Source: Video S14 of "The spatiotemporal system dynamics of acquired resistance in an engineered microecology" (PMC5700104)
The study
The authors built two non-motile E. coli strains and follow how they grow together on rich agar. The killer constantly secretes the diffusible signal AHL. In the prey, AHL bound to LuxR switches on a lysis protein (protein E). Arabinose and IPTG induce LuxR in the prey.

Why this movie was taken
It tests how robust the plate pattern is when the starting proportions change. Most plates used prey and killer at 1:1 (by OD600); this one appears to be the 1:2 prey-to-killer plate (the text lists 1:2 and 2:1 as Videos S14 and S15, respectively). There is no arabinose or IPTG. Prey was spread evenly over an LB plate and dried, then killer was dotted at the centre. One plate, probably the standard 8.5 cm size, was scanned on a flatbed scanner at 37 °C, one frame per hour, 0 to 100 hr (clock printed). These are scanner images, not fluorescence. In some of the paper's videos a red overlay marks the estimated rate of brightness change; it is probably used here too, but this is not stated.

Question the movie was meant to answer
How does growth across the plate change over time and with distance from the killer at this starting ratio?

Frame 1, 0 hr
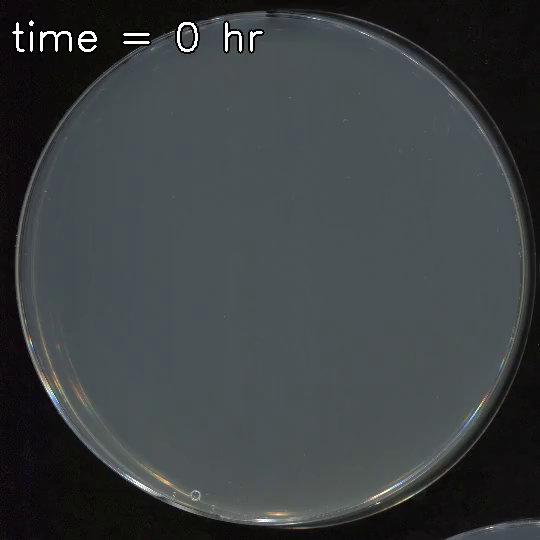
Two non-motile E. coli strains share this plate: a thin, even layer of prey and a drop of killer at its centre, neither visible yet. The killer makes AHL constantly, and AHL should diffuse outward through the agar, so prey nearest the centre meet the highest dose first. Inside prey, AHL binds LuxR, and the complex switches on protein E; from other work, E blocks cell-wall precursor synthesis, so growing cells burst as they try to divide. With no arabinose or IPTG, LuxR should come only from leaky expression, so any killing probably depends on a low receptor level meeting plenty of AHL. Since neither strain swims, the pattern should come from local growth, lysis, and diffusion of AHL and nutrients. The experiment asks whether that pattern holds when killer probably outnumbers prey two to one.

At 0 hr the cells are too sparse to scatter detectable light: the agar is uniformly clear, with no lawn and no central colony. They are probably in lag or just starting to divide, with AHL only beginning to build up around the killer. This blank state is the baseline; later brightening will report biomass, but it cannot by itself separate prey from killer, or lysis from slowed growth.

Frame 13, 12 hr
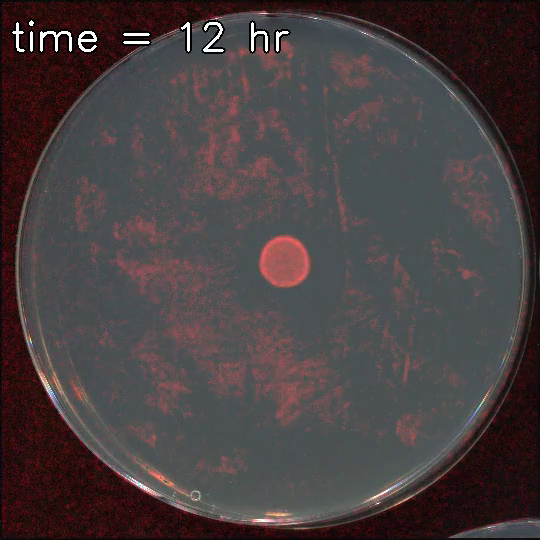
The killer is the first strain to grow to a visible density, while the prey is only starting to register. A killer colony appears at the centre by 8 hr, and its growth signal strengthens to 12 hr. Its diameter stays nearly fixed, at roughly 8 mm if the plate is standard, as expected for cells that cannot swim. Killer probably leads because its inoculum sits in one drop, whereas prey spread over the whole plate need more doublings to scatter enough light. The colony's brighter rim at 12 hr suggests faster growth where cells reach fresh nutrients, although drop drying could have concentrated cells there.

Between 10 and 12 hr, the overlay, if it marks growth rate, picks up streaky patches of prey, probably following uneven spreading. The agar just around the killer lacks signal, which would fit AHL-triggered lysis or nutrient competition. Similar gaps lie far from the killer, so this is not yet evidence of killing.

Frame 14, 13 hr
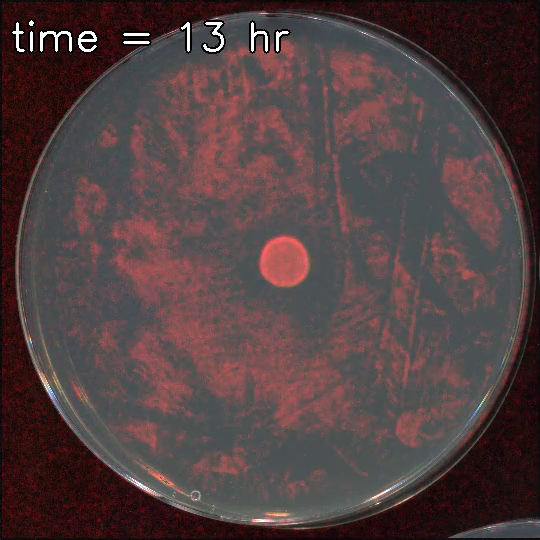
The prey is now growing to visible density over much of the plate. In one hour its separate patches strengthen, spread and merge, most clearly in the broad areas on either side of the killer. Since these cells cannot swim, the patches are probably not migrating. Thinner-seeded areas are catching up: on rich agar at 37 °C, *E. coli* can double two or three times in an hour, enough to make up a few-fold difference in inoculum. The straight streaks and sharp-edged gaps support uneven spreading as the cause.

The killer keeps thickening at an unchanged diameter, with its rim still strongest. Prey immediately around it still give little signal, leaving an irregular band roughly 3–6 mm wide as the lawn fills in beyond. That makes a killer effect more plausible, through AHL-triggered lysis or nutrient depletion by the dense colony. However, distant gaps also persist, so poor seeding is not excluded.

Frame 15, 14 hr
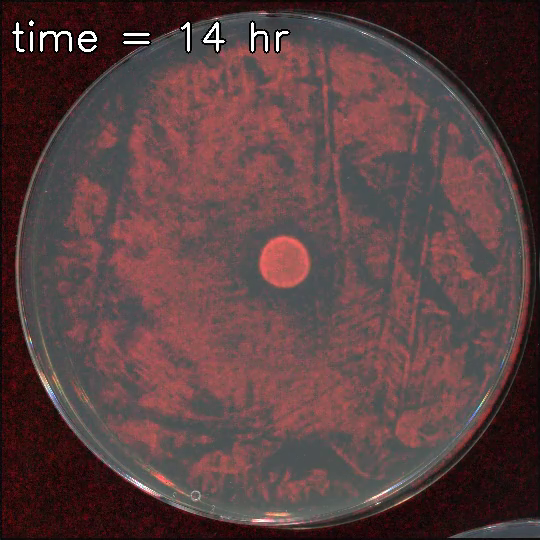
The prey lawn is closing over most of the plate as thinner-seeded cells reach visible density about an hour behind their neighbours. Patches separate at 13 hr have merged into a nearly continuous sheet, while sharp-edged gaps remain along streaks and in outlying areas, probably where few prey were deposited.

Against this fuller lawn, prey beside the killer now stand out as suppressed: a roughly 3 mm band follows the colony's outline all the way round, and growth signal rises gradually beyond it. That shape strengthens the case for a killer effect over chance seeding. Some prey in the outer part of the earlier, wider band are now brightening, so they were delayed rather than absent. By diffusion estimates, AHL could have travelled about a centimetre, so a dose threshold might set the boundary if leaky LuxR is limiting. Nutrient drain by the still-thickening killer would give a similar gradient, and lysis itself is not visible.

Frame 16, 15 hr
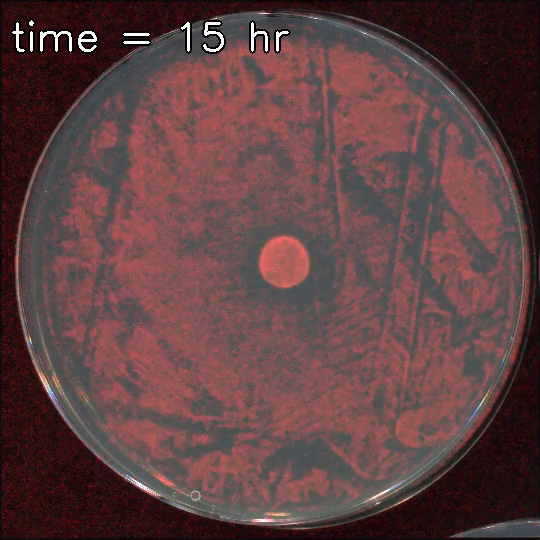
Prey growth is becoming graded with distance from the killer: outlying prey are still speeding up, while prey nearer the centre have stopped speeding up. Toward the plate edge, patches strengthen and join and some gaps narrow, as expected where sparse cells needed extra doublings. Over roughly 1-2 cm around the killer the growth signal only holds its 14 hr level, and on the side in the lower half of the plate it looks slightly more mottled. If the overlay marks rate, this means net growth levelling off there, not loss of cells, and the lawn is still brightening.

AHL spreading outward could be inducing enough protein E from leaky LuxR for lysis to offset some division. Early-growing prey depleting local nutrients is another possibility, and one hour cannot separate them. The suppressed band beside the killer persists.

The killer colony keeps nearly the same diameter, but its signal is more even and the rim stands out less, so any edge growth advantage is probably fading.

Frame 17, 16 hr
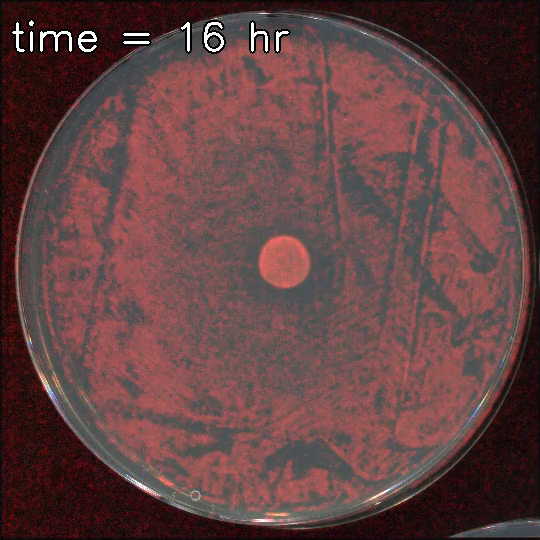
Prey are slowing in a widening zone centred on the killer, while those farther out keep growing. The faint, mottled growth signal seen at 15 hr mainly on one side now surrounds the colony, reaching roughly 2 cm from its centre and fading gradually into stronger outer growth. Near the plate edge, sparse prey are still filling in, though the larger seeding gaps persist.

This roughly radial spread, cutting across patches of the lawn, makes a diffusible influence from the killer more likely than chance seeding. By diffusion estimates, AHL could reach this distance at a low dose, so leaky LuxR might support enough protein E for lysis to offset some division. But nutrient depletion would also slow prey, especially where the lawn matured early, and a weak rate signal does not show that biomass is falling.

The killer is still thickening at the same diameter, but its interior signal looks slightly weaker and patchier, so its own growth may be slowing.

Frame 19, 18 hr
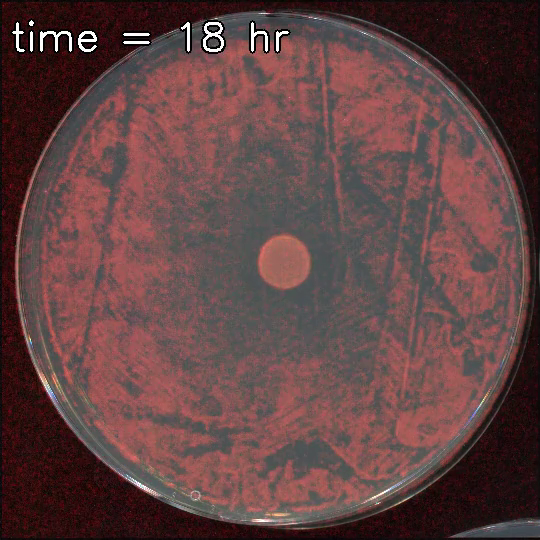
Prey around the killer are slowing further, hour by hour from 16 to 18 hr, and those closest to it are approaching no net growth. The nearly silent zone has widened from a narrow band to roughly 0.5 cm beyond the colony's edge, and growth is weak and patchy for another 0.5-1 cm. Lawn brightness in this inner area still creeps up, at less than half the rate of the outer lawn. Prey nearer the plate edge keep growing strongly, so the slowdown follows distance from the killer, although uneven seeding roughens it. Accumulating AHL probably brings more prey toward the dose where protein E-driven lysis balances division, even with leaky LuxR. Biomass does not fall.

The killer colony's interior growth signal drops while a thin rim stays active, so the edge advantage I thought was fading at 15 hr is evident again. Interior cells are probably short of nutrients or oxygen. Rim growth suggests that nutrients remain beside the slowed prey, which weakens complete local exhaustion as the explanation, though partial depletion could still contribute.

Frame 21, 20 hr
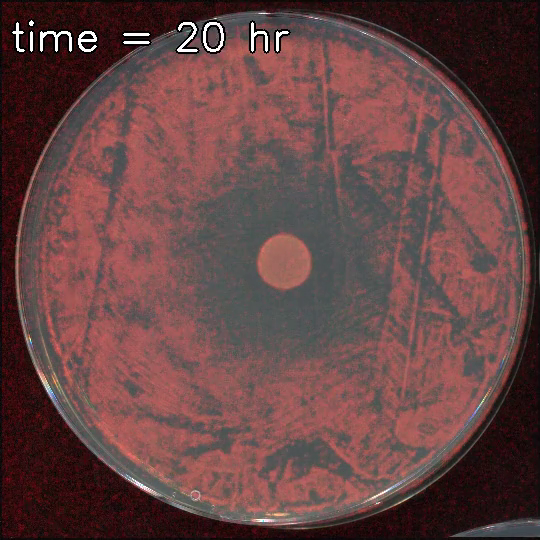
Prey are splitting into two states: those within about 0.7 cm of the killer's edge have almost stopped net growth, while those farther out are growing faster again. The scattered growth signal left inside this zone at 18 hr mostly disappears by 20 hr. Meanwhile, the mottled lawn roughly 1.8-2.2 cm from the colony centre fills in with clearly stronger signal, so the boundary sharpens as the silent area widens slightly. Seeding gaps still blur it on one side.

This corrects my reading of a steadily widening slowdown: its outer part was temporary, perhaps a pause as prey switched nutrients in LB. A sharper boundary fits a threshold response, with inner prey probably receiving enough AHL for leaky LuxR to drive protein E-mediated lysis that balances division. Local nutrient loss remains possible, and biomass does not fall.

The killer's interior keeps slowing while its thin rim remains active, and the colony has widened by only a few tenths of a millimetre since 16 hr, as expected of slow edge growth by non-motile cells.

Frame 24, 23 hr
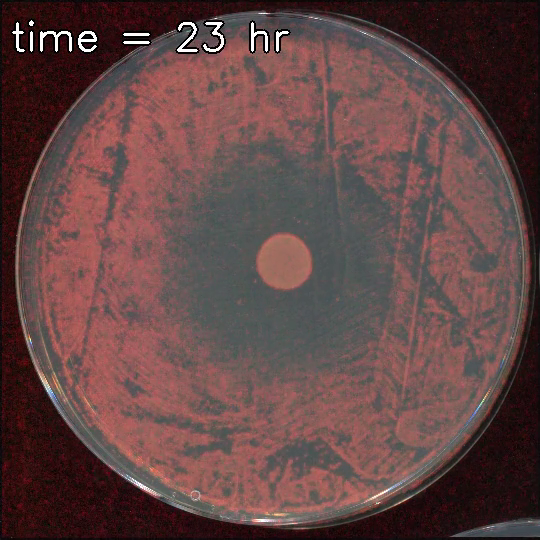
Prey arrest is advancing outward again, as cells just beyond the old boundary slow and then stop net growth. From 20 to 23 hr the nearly silent zone expands each hour, most on the side facing the large, evenly seeded lawn, where its edge moves from about 1.1 to 1.6 cm from the colony centre; growth reaches half its outer strength only near 2 cm. So the sharpening at 20 hr was a brief stage, and its fast-growing outer prey were not a stable second state. Accumulating AHL is probably carrying its effective dose farther out; the observed 1-2 mm per hour is plausible for diffusion from a constant source. Leaky LuxR could then yield enough protein E for lysis to match division.

Growth signal also weakens modestly in parts of the outer lawn, suggesting general nutrient depletion, which could help the zone spread. A few specks of growth near the killer might be surviving prey, but need following. The killer keeps its active rim and is widening very slowly, to about 9 mm.

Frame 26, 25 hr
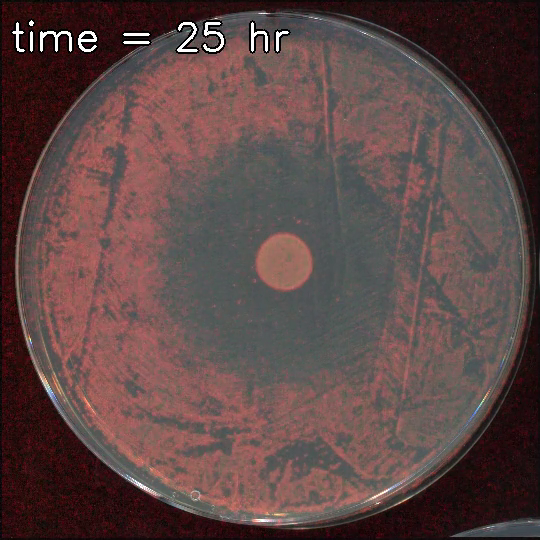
Small groups of cells are now growing inside the arrested prey zone, while the outer lawn begins to slow for a different reason. The few specks near the killer at 23 hr persist in place, strengthen and are joined by others by 25 hr, mostly within about 1 cm of the colony's edge, so they are real local growth. They are probably prey that escaped killing, for example through mutations disabling LuxR or protein E, and that now use nutrients spared by their arrested neighbours. Stray killer cells are also possible. Their growth where AHL should be highest argues against complete nutrient exhaustion there.

The arrest boundary moves little, staying near 2 cm from the colony centre on its most advanced side, but it becomes cleaner. Farther out, growth weakens most toward the plate edge on one side, while prey bordering streaks and gaps stay active. That pattern does not follow distance from the killer, so those prey are probably entering stationary phase as nutrients run low. The killer's rim stays active and its interior weakens slightly.

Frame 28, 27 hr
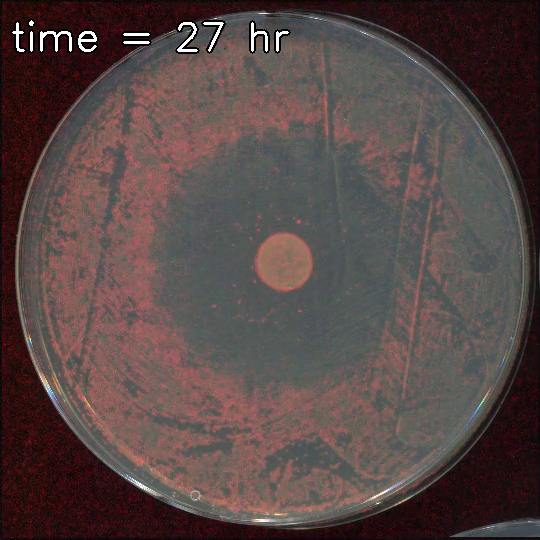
The outer prey lawn is now running down, and the growth that remains is concentrating in a band bordering the arrested zone. Growth signal falls hour by hour from 25 to 27 hr, most toward the plate edge and on the side that slowed first, while prey just outside the boundary and along some streaks stay more active. Prey beside sparse or arrested areas probably receive nutrients that went unused there, perhaps supplemented by contents of lysed cells, while the dense outer lawn enters stationary phase.

That makes my 23 hr suggestion that nutrient depletion helps the arrest spread less likely, and favours AHL-triggered killing. The boundary grows cleaner and advances only about 1 mm, on the side facing the large lawn, consistent with a dose threshold.

The growing specks around the killer strengthen in place and more appear, as expected of colonies, probably prey escapees. The killer's active rim is extending the colony very slowly, to a little over 9 mm across.

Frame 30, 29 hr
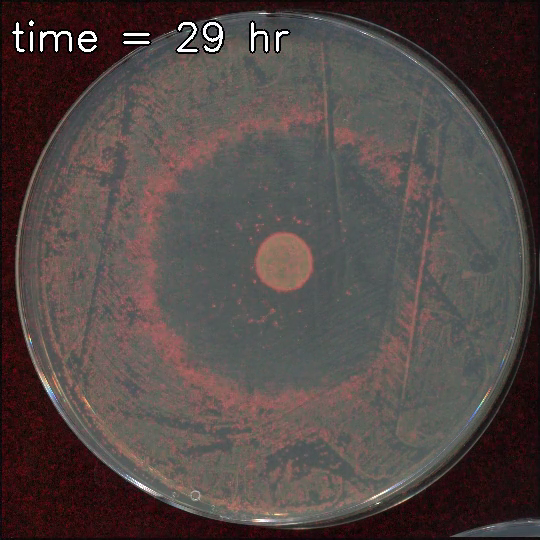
The prey have sorted into three concentric regions: an arrested zone around the killer, a narrow ring still growing along its border, and an outer lawn mostly entering stationary phase. From 27 to 29 hr, growth signal fades hour by hour across the outer lawn, leaving a ring roughly 3-6 mm wide just outside the arrested zone, broken on the side with the long streaks. Ring prey probably receive too little AHL to be stopped, yet benefit from nutrients diffusing out of the zone where prey consumed little. Mild lysis could also have kept them sparser and delayed their exhaustion.

The inner boundary hardly moves, staying about 2.2 cm from the colony centre, so the steady advance I inferred at 23 hr has largely stalled. AHL may be leveling off near the threshold dose there.

Specks near the killer persist and more appear, supporting escapee colonies. The killer's interior weakens slightly, while its active rim keeps widening the colony slowly, by about 1 mm in all since it became visible.

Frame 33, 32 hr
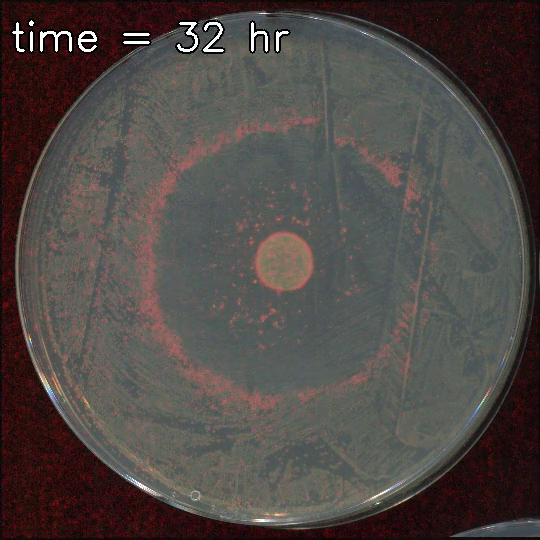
The growing ring is narrowing from its outer side, as would happen if its prey depend on nutrients diffusing out of the arrested zone. From 29 to 32 hr the outer lawn goes nearly silent, with faint growth lasting mainly on the side away from the long streaks. Ring prey next to the boundary keep growing in a band now about 2-4 mm wide, probably intercepting nutrients before they reach cells farther out. The inner boundary stays a little over 2 cm from the killer's centre, which supports a stalled AHL threshold.

Inside the arrested zone, specks strengthen in place, multiply and begin to cluster, mostly within about 1.5 cm of the killer's centre. Few appear between there and the ring. Prey nearest the killer stopped earliest, so they probably left the most nutrients and space for escapees, whereas prey arrested later had already used more. Escapee identity remains unproven.

The killer's interior continues to slow and grow patchier, while its active rim extends the colony slightly, to about 9.5 mm.

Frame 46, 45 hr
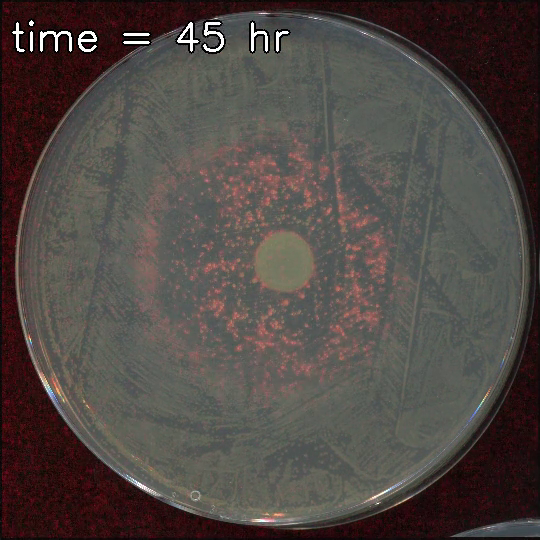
Two things happen at once between 32 and 45 hr: the prey lawn outside the arrested zone loses density, and survivors inside the zone grow out. From about 32 to 38 hr the lawn darkens by roughly a tenth, first in the ring just outside the boundary, around 33-34 hr, and then outward, reaching the outer lawn by 35-37 hr, while the zone and the killer do not darken. The overlay lights up over this lawn too, so it apparently marks change in either direction and here reports loss, not growth. Partial lysis fits, with AHL finally reaching enough of the prey; its outward order is opposite to the lawn's earlier run-down, which began toward the edge. Shrinking of starved cells could also reduce scattering. Ring prey then slowly regain density from about 38 hr.

Inside the zone, specks multiply and strengthen, especially after 38 hr, and by 45 hr hundreds reach nearly 2 cm from the killer's centre. The innermost persist as pale colonies with weaker growth signal, so activity is passing outward, probably as nutrients near the killer are used up. Discrete foci fit rare survivors, probably prey with disabled LuxR or protein E; persisters or stray killer cells remain possible.

The killer's interior falls silent by about 38 hr and its rim then fades, consistent with stationary phase.

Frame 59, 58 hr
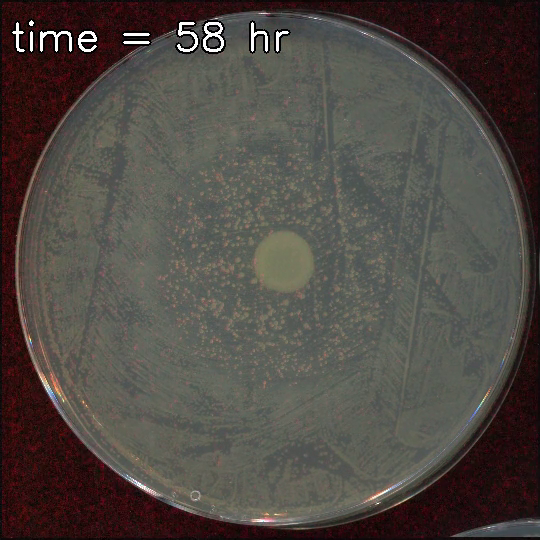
Escapee growth peaks and then falls away within a few hours, leaving a nearly fixed field of colonies. Growth signal strengthens to 47 hr and then concentrates by 49 hr in the last quiet sector, facing the large lawn; by 52 hr it has collapsed, and only weak traces remain at 58 hr. Hundreds of pale colonies persist, covering a little over a third of the zone and still separated by sparse prey. Such a near-synchronous stop fits shared nutrients running out, rather than colonies filling all the space.

In that last sector, the prey just outside the zone regain density, and growth then passes inward from 45 to 49 hr while foci fill in from the killer side. Falling AHL may have released some low-dose prey at the margin, though nutrients diffusing inward could do the same. Discrete inner colonies still favour rare escapees.

The outer lawn, which darkened at 32-38 hr, begins to brighten again by about a tenth, most clearly just outside the zone and too slowly for the overlay to mark it. Survivors growing on lysate would do this. The killer's rim weakens further with almost no expansion, consistent with stationary phase; whether it still makes AHL cannot be seen.

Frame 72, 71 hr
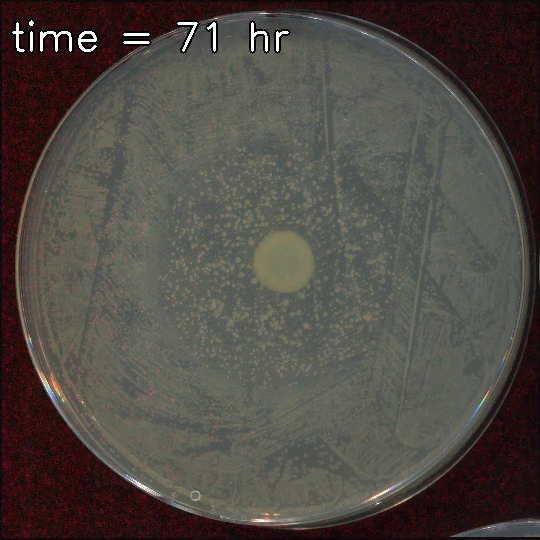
Rapid growth is over, but the outer prey lawn keeps slowly regaining density while the killing-and-escape pattern in the zone is nearly fixed. From 58 to 71 hr the lawn outside the zone brightens by roughly another tenth, most in a broad band about 2.4-3.2 cm from the killer's centre, and its texture becomes more granular. That fits small groups of surviving prey growing on recycled nutrients. The growth signal hardly registers it because the rise is so slow. Agar drying is a weaker explanation, because the zone inside brightens much less.

Weak growth signal lingers on the putative escapee colonies to about 60 hr, then nearly vanishes by 64 hr, so the stop I described at 58 hr had a slow tail. The colonies keep their positions with little further enlargement, and sparse prey still separate them, which suggests that shared nutrients, rather than space, ran out there.

The killer stays the same width, about 10 mm, but its interior becomes slightly paler and its rim less distinct. With almost no growth signal there, ageing or drying of the dense colony is more likely than renewed division. The arrested zone does not refill with a continuous lawn, so there is no sign of broad prey recovery inside it, although starvation would prevent it even if AHL fell.

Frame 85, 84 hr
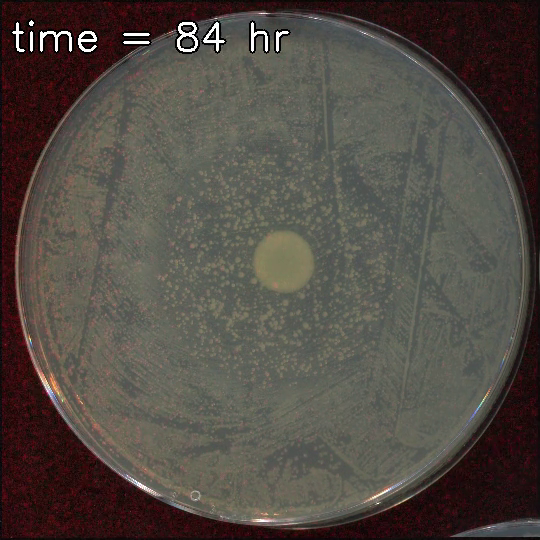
The outer lawn continues its slow recovery from 71 to 84 hr, while the pattern inside the zone does not change. Outside the zone the lawn brightens by nearly another tenth, now extending toward the plate edge, and becomes more granular, as if many small clusters of surviving prey were growing on nutrients recycled from dead cells. Inside, the putative escapee colonies keep their positions and sizes, sparse prey still separate them, and the killer does not widen. Prey inside are probably starved, so this persistence cannot show whether AHL is still active; in other work, lysis by protein E is tied to cell division (PMC11126076).

The killer's interior brightens slightly, with a faint, diffuse signal around 75-78 hr that is gone by about 80 hr, and no gain in width. That probably reflects ageing or drying of the dense colony, although brief growth on nutrients recycled from dead cells is possible. Weak specks become slightly more numerous by 84 hr on the side facing the large lawn, mainly toward the plate edge. Similar flicker in the cell-free background limits them individually, but the whole outer lawn's gain in density supports slow growth there.

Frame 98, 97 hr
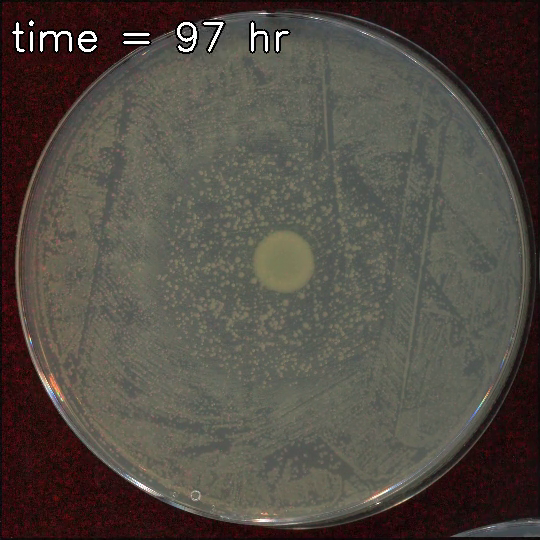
The outer lawn's slow recovery is levelling off, and the rest of the pattern holds from 84 to 97 hr. Lawn brightness outside the zone rises only slightly more, mostly toward the plate edge and before about 90 hr, so the surviving prey there are probably running out of recycled nutrients. The putative escapee colonies keep their positions and sizes with sparse prey still between them, the surrounding lawn does not advance inward, and the killer does not widen. The killer's interior darkens slightly at 88-95 hr, reversing much of its earlier brightening; a faint signal there near 90-91 hr therefore marks loss or drying rather than growth.

At this starting ratio, the zone preserves early history: prey within about 2 cm of the killer's centre were stopped before forming a full lawn, probably by AHL acting through leaky LuxR and protein E, and scattered survivors then grew until shared nutrients probably ran out. Starved cells can neither refill the zone nor be readily lysed, so this stability does not show that AHL is still active. Lysis and escapee identity remain inferred, because the scans show only density.

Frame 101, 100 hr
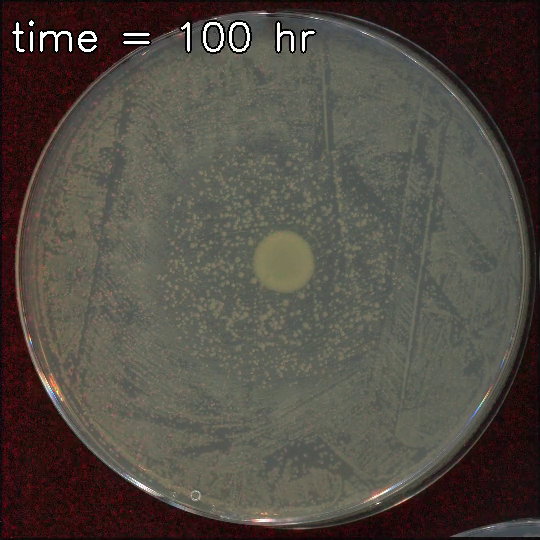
Both strains are now static, with no resolvable growth or clearing from 97 to 100 hr: the killer stays about 10 mm wide, the putative escapee colonies hold their size and spacing, and the sparse prey between them do not fill in.

The outer lawn, which had been slowly regaining density, is level, and its granular texture of small pale foci stays put. These could be tiny clusters of surviving prey that grew on nutrients from dead neighbours and have now stopped; in other work, starved *E. coli* populations accumulate genetic variants, and surviving cells recycle resources from dead ones (PMC5444009, PMC10079935). Weak growth signal still sits on some points, but cell-free background specks persist almost as well over these three hours, so it is not evidence of continuing growth.

The foci are far from the killer and do not track its boundary, so they give no sign of renewed killing or release from AHL. Growth depended on distance from the killer mainly during the first two days, and starvation probably preserved the result.

